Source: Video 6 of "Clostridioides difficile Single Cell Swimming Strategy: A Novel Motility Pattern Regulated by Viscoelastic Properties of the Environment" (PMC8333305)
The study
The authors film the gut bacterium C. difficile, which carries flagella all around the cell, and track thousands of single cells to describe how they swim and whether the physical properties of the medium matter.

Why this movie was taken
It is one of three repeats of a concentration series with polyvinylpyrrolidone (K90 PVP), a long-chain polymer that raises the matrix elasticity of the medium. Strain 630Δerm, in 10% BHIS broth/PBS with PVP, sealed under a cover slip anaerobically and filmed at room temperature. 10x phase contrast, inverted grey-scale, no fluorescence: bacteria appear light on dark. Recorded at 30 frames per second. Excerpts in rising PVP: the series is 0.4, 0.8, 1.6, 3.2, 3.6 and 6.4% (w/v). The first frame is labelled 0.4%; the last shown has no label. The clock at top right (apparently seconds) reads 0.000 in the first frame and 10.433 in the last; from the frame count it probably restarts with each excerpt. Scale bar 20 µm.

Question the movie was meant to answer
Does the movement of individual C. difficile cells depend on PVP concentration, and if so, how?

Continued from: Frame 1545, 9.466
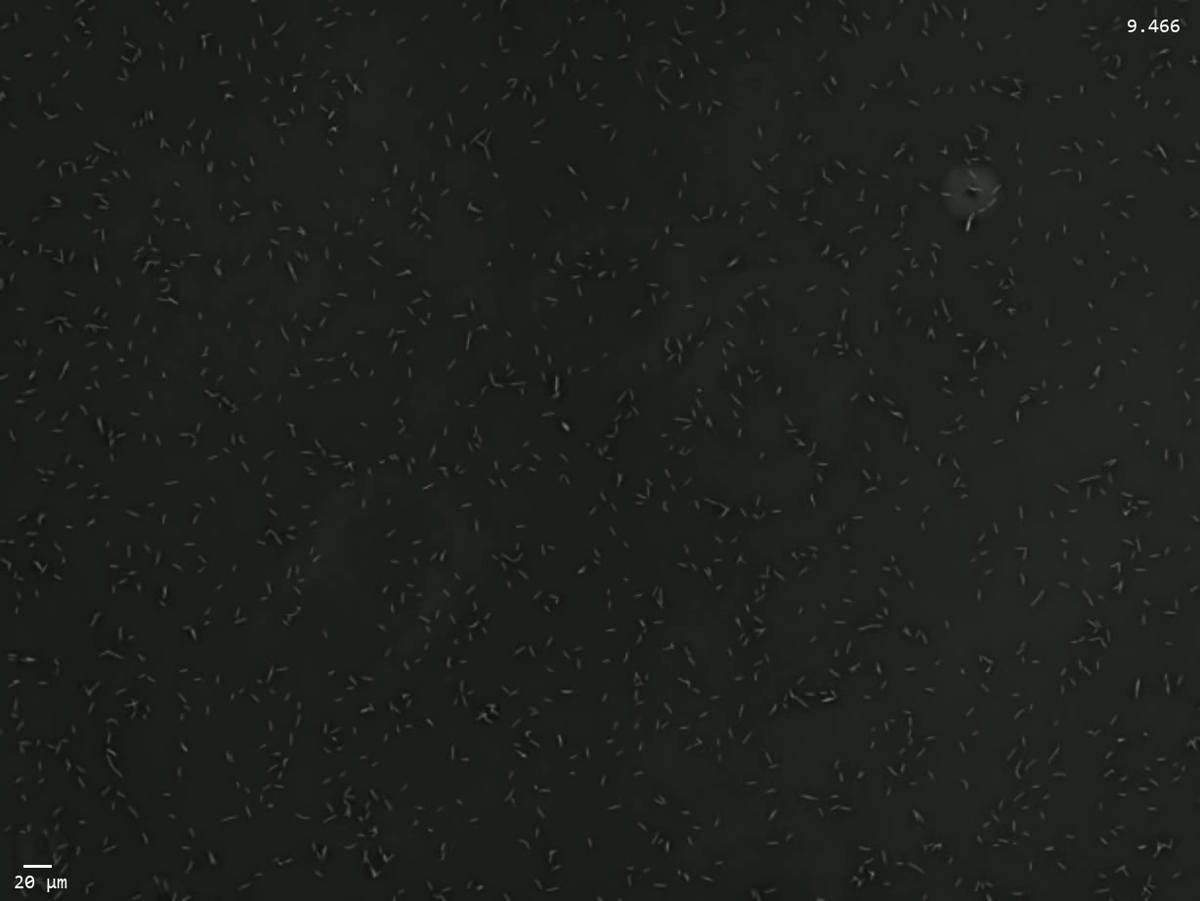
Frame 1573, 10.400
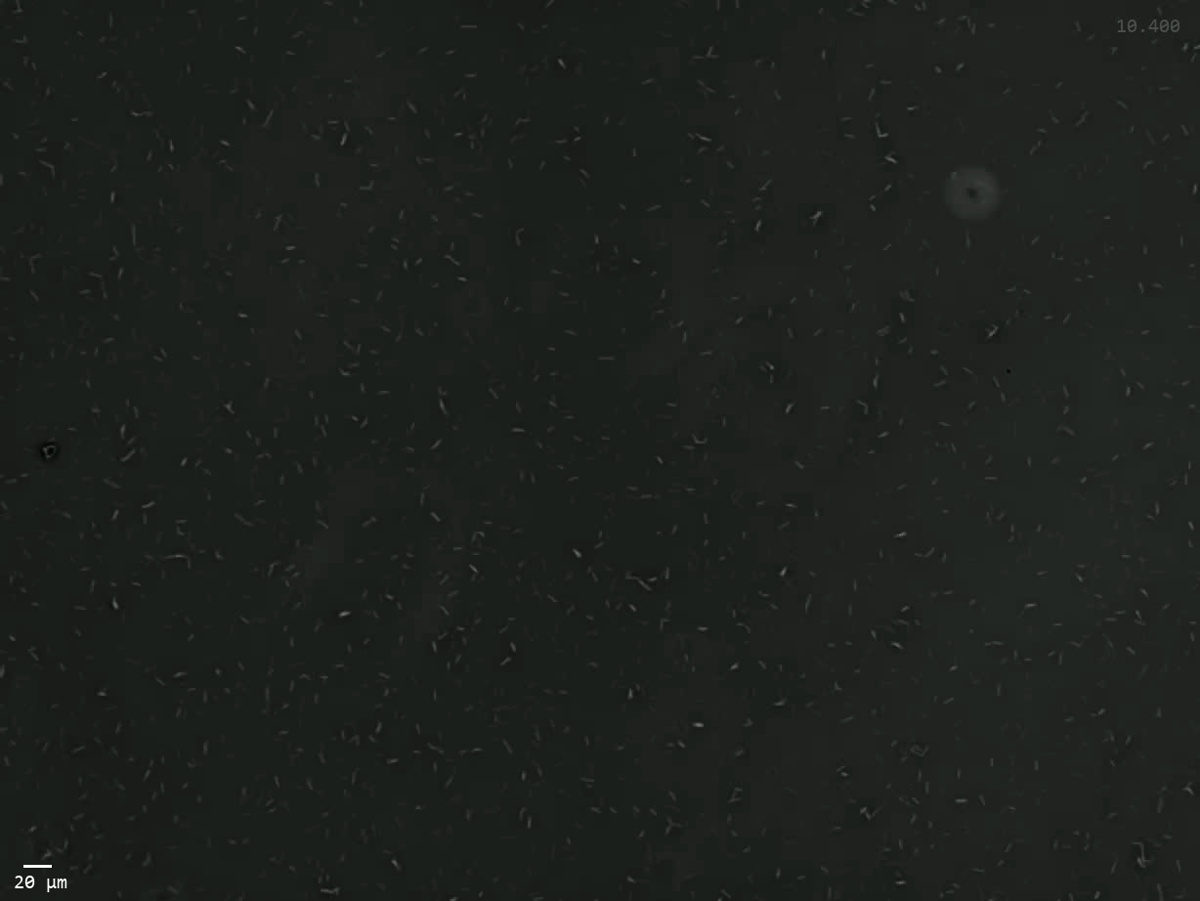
At 3.6% PVP, *C. difficile* keeps swimming for as long as this sample can be read. The long rod that left the optical mark continues away from it along its own axis, advancing about 7 µm between 9.466 and 10.000 s, or roughly 13 µm/s. This matches its earlier pace, with no visible pause or backward step. Its motors are therefore probably still giving steady thrust against the raised drag. Ordinary rods nearby do the same: in half a second the median cell moves about 6.4 µm, a little more than a body length, which again means 12 µm/s. The speed has not changed measurably over the excerpt, so these cells are neither tiring nor adapting within ten seconds.

The sparser population at 10.400 is not death, departure or a response to polymer: from about 10.1 s the old cells fade in place along with the clock while other rods emerge, so the next sample is probably dissolving in. Its motility cannot be judged yet.

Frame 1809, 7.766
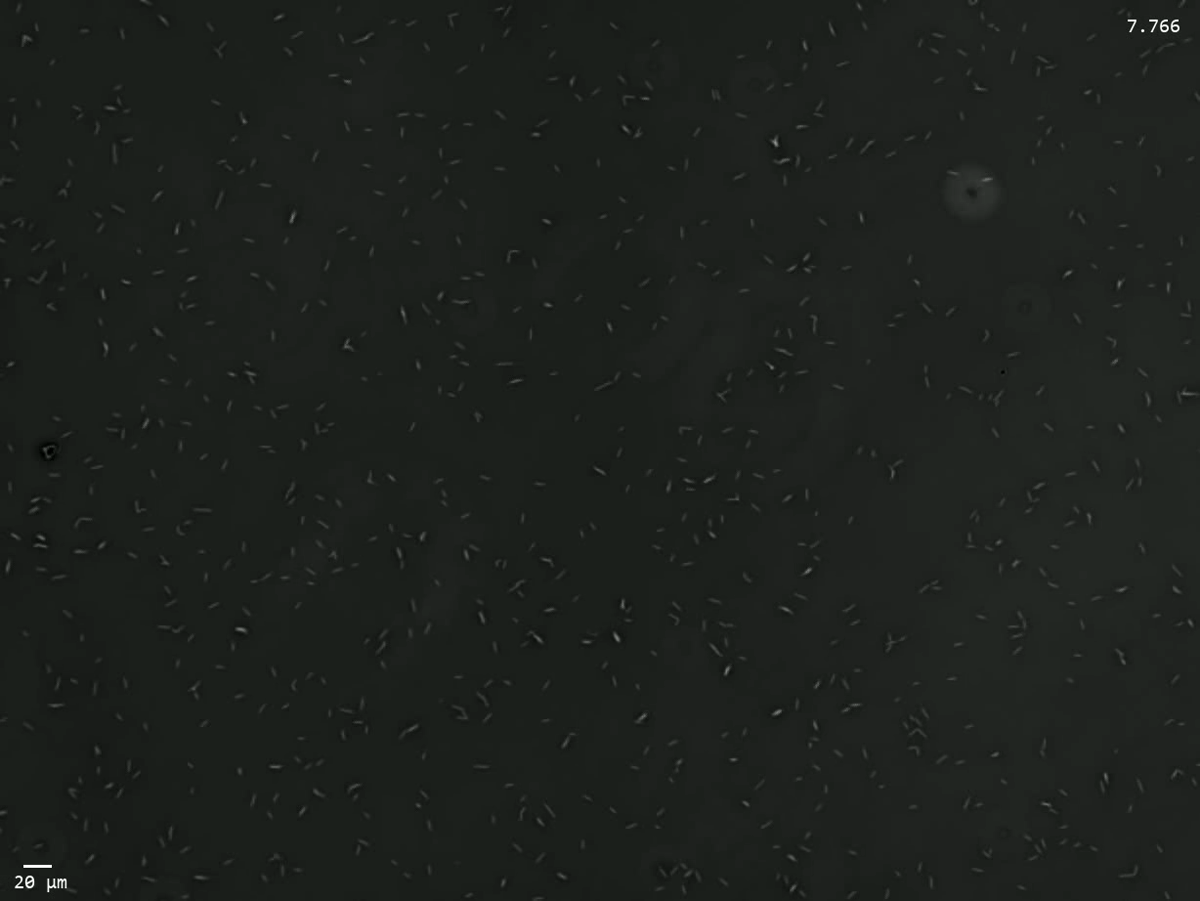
At 6.4% PVP, the highest dose in the series, *C. difficile* still swims, now more slowly but in very straight lines. One bright rod near the left side advances about 55–60 µm between 1.233 and 7.766 s, roughly 9 µm/s in near-even steps and mostly along its own length, with no visible backward step. It is typical: the cells I can follow move a median of 55 µm in that time, and about nine in ten are under way. Most hold their heading for several seconds, with less curving than at 3.6%.

About half of the cells head broadly toward one side and a quarter the opposite way, the former slightly faster. A drift of about 1 µm/s would explain the difference in speed, but it is a small part of the movement. Rods beside the fixed dark speck travel in all directions, so no local current needs to be invoked there. PVP this concentrated is probably more than ten times as viscous as water, making diffusion negligible, so motors are delivering thrust against heavy drag. The slowing from about 12 to 9 µm/s fits that added load.

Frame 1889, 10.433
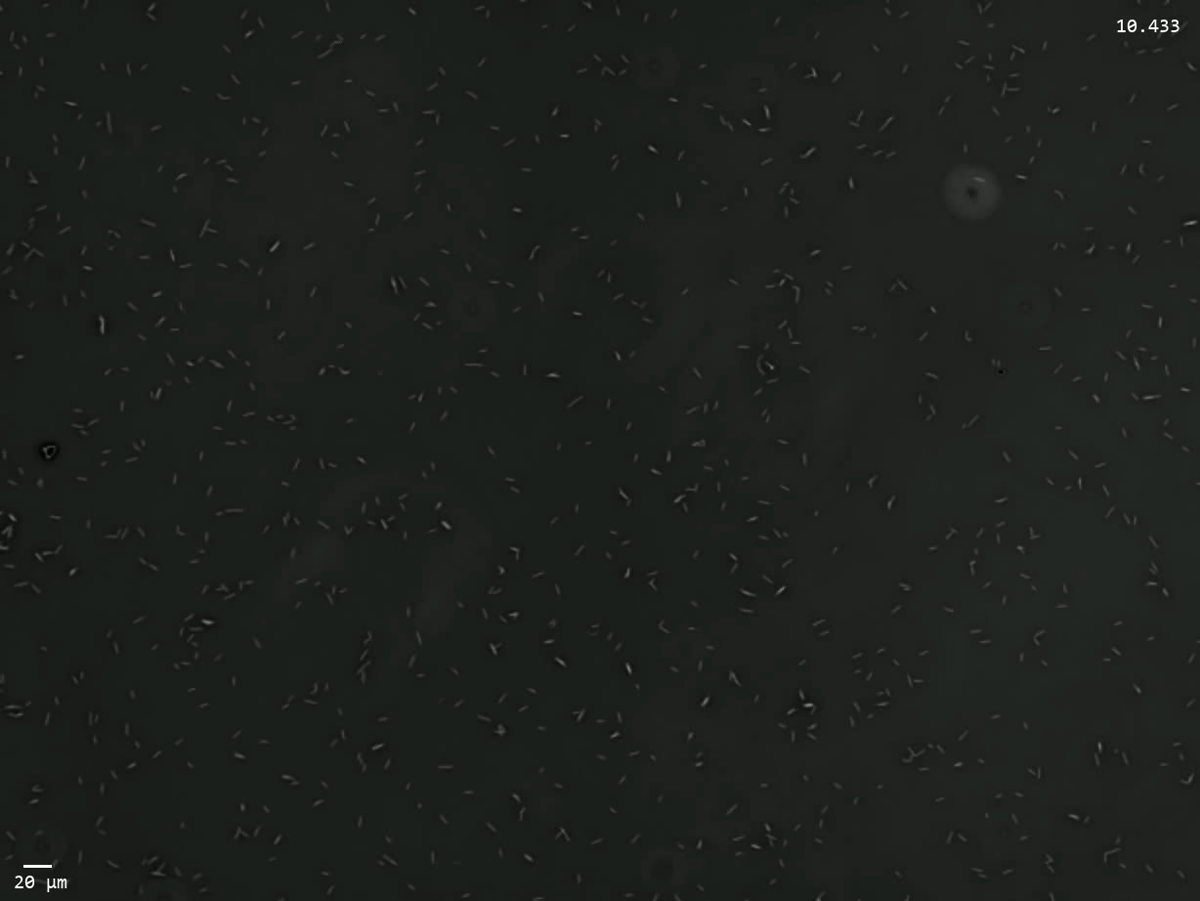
At 6.4% PVP, *C. difficile* swims one way to the end of the series. Near the field centre, one horizontal rod advances about 20 µm to one side in 2.7 s, while a nearby rod travels roughly 30 µm the opposite way and another moves obliquely along its axis by about 25 µm. Their steps are fairly even, at roughly 8–11 µm/s, with no visible backing up, while a hooked form among moving neighbours stays almost in place. The whole population agrees: the median cell covers 22 µm in this time, and clear reversals come at most once in a few minutes of swimming per cell. Sustained thrust against such drag suggests stable, coordinated filaments, though I cannot see a bundle.

Across this repeat, cells shuttled on the spot at 0.4 and 0.8%, ran back and forth with a cycle of about 2 s at 1.6%, and swam in long runs from 3.2% upward, at about 12 µm/s at 3.2 and 3.6% and 9 µm/s at 6.4%. PVP thus seems to act mainly by lengthening the time between reversals, while drag finally lowers speed; elasticity, viscosity and sample differences remain unseparated.

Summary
*C. difficile* swims by rotating flagella spread around its rod-shaped body, and thrust and drag both depend on the medium. At 0.4% PVP (clock 0.000 to about 9.9), rods stepped back and forth along their own length several times a second, ending less than a body length away after 8 s. At 0.8% (1.1–9.9) the strokes were about 2 µm, roughly twice a second. At 1.6% (0.333–9.1), cells ran 5–6 µm for about a second, then reversed, so net travel stayed near a body length. At 3.2% (1.166–9.966), reversing gave way to long, curved runs at 12–13 µm/s in the moving cells, while just under half of the cells stayed fixed. At 3.6% (0.27–10.0), over nine in ten swam at about 12 µm/s with few reversals. At 6.4% (1.233–10.433), about nine in ten swam very straight at about 9 µm/s. Flagella were never visible, so bundling is inferred. Changes in cell number came from changes of sample.

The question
Yes: in this repeat, the movement of individual cells depends on PVP, and what changes first is how long a cell keeps going before it reverses. That interval grows from a fraction of a second (0.4 and 0.8%) to about one second (1.6%) and then to many seconds (3.2% and above), so the median net travel in 2 s rises from 1.7 and 2.3 µm to about 4 µm and then to 23 µm at 3.6%. At 6.4% runs are straightest, but speed falls by about 30%. Motors are probably already driving the shuttling at the lowest dose, so polymer does not simply switch them on. The fixed cells at 3.2% are not a dose effect, because in another repeat of the series many cells are fixed at 3.6 and 6.4% but few at 3.2%. The same group reports long runs only when high-molecular-weight polymers raise matrix elasticity (PMC10098170). This movie alone cannot separate elasticity from viscosity, and each dose is a separate sample.

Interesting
1. The cell carries flagella all around yet reverses end for end, and PVP stretches the rhythm. Higher load may slow motor switching, as proposed for *E. coli*, where viscosity suppresses tumbles and elasticity raises speed (PMC4938119); in *Caulobacter*, however, polymer did not change switching intervals (PMC4302598). I am confident of the rhythm at 0.8 and 1.6%; at 0.4% it may be faster than I could sample. Labelled flagella, and a viscous but inelastic medium as control, would test the cause.

2. Speed falls only from about 12 to 9 µm/s between 3.6 and 6.4%, although viscosity should rise considerably more. Motors may have torque to spare, or the polymer may thin locally around fast filaments. The slowing is clear across hundreds of cells, with drift of only about 1 µm/s; the reason is a guess. Bulk rheology on the same media would help.

3. Fixed and swimming cells share the same field at 3.2%, and the fixed ones hardly even wobble. Attachment to the glass is likeliest. At 3.6% a swimmer lay across a fixed rod for about half a second and left, so contact need not capture a cell. Treated glass, a non-flagellated mutant and a flagellated, paralysed one would show what holds them.

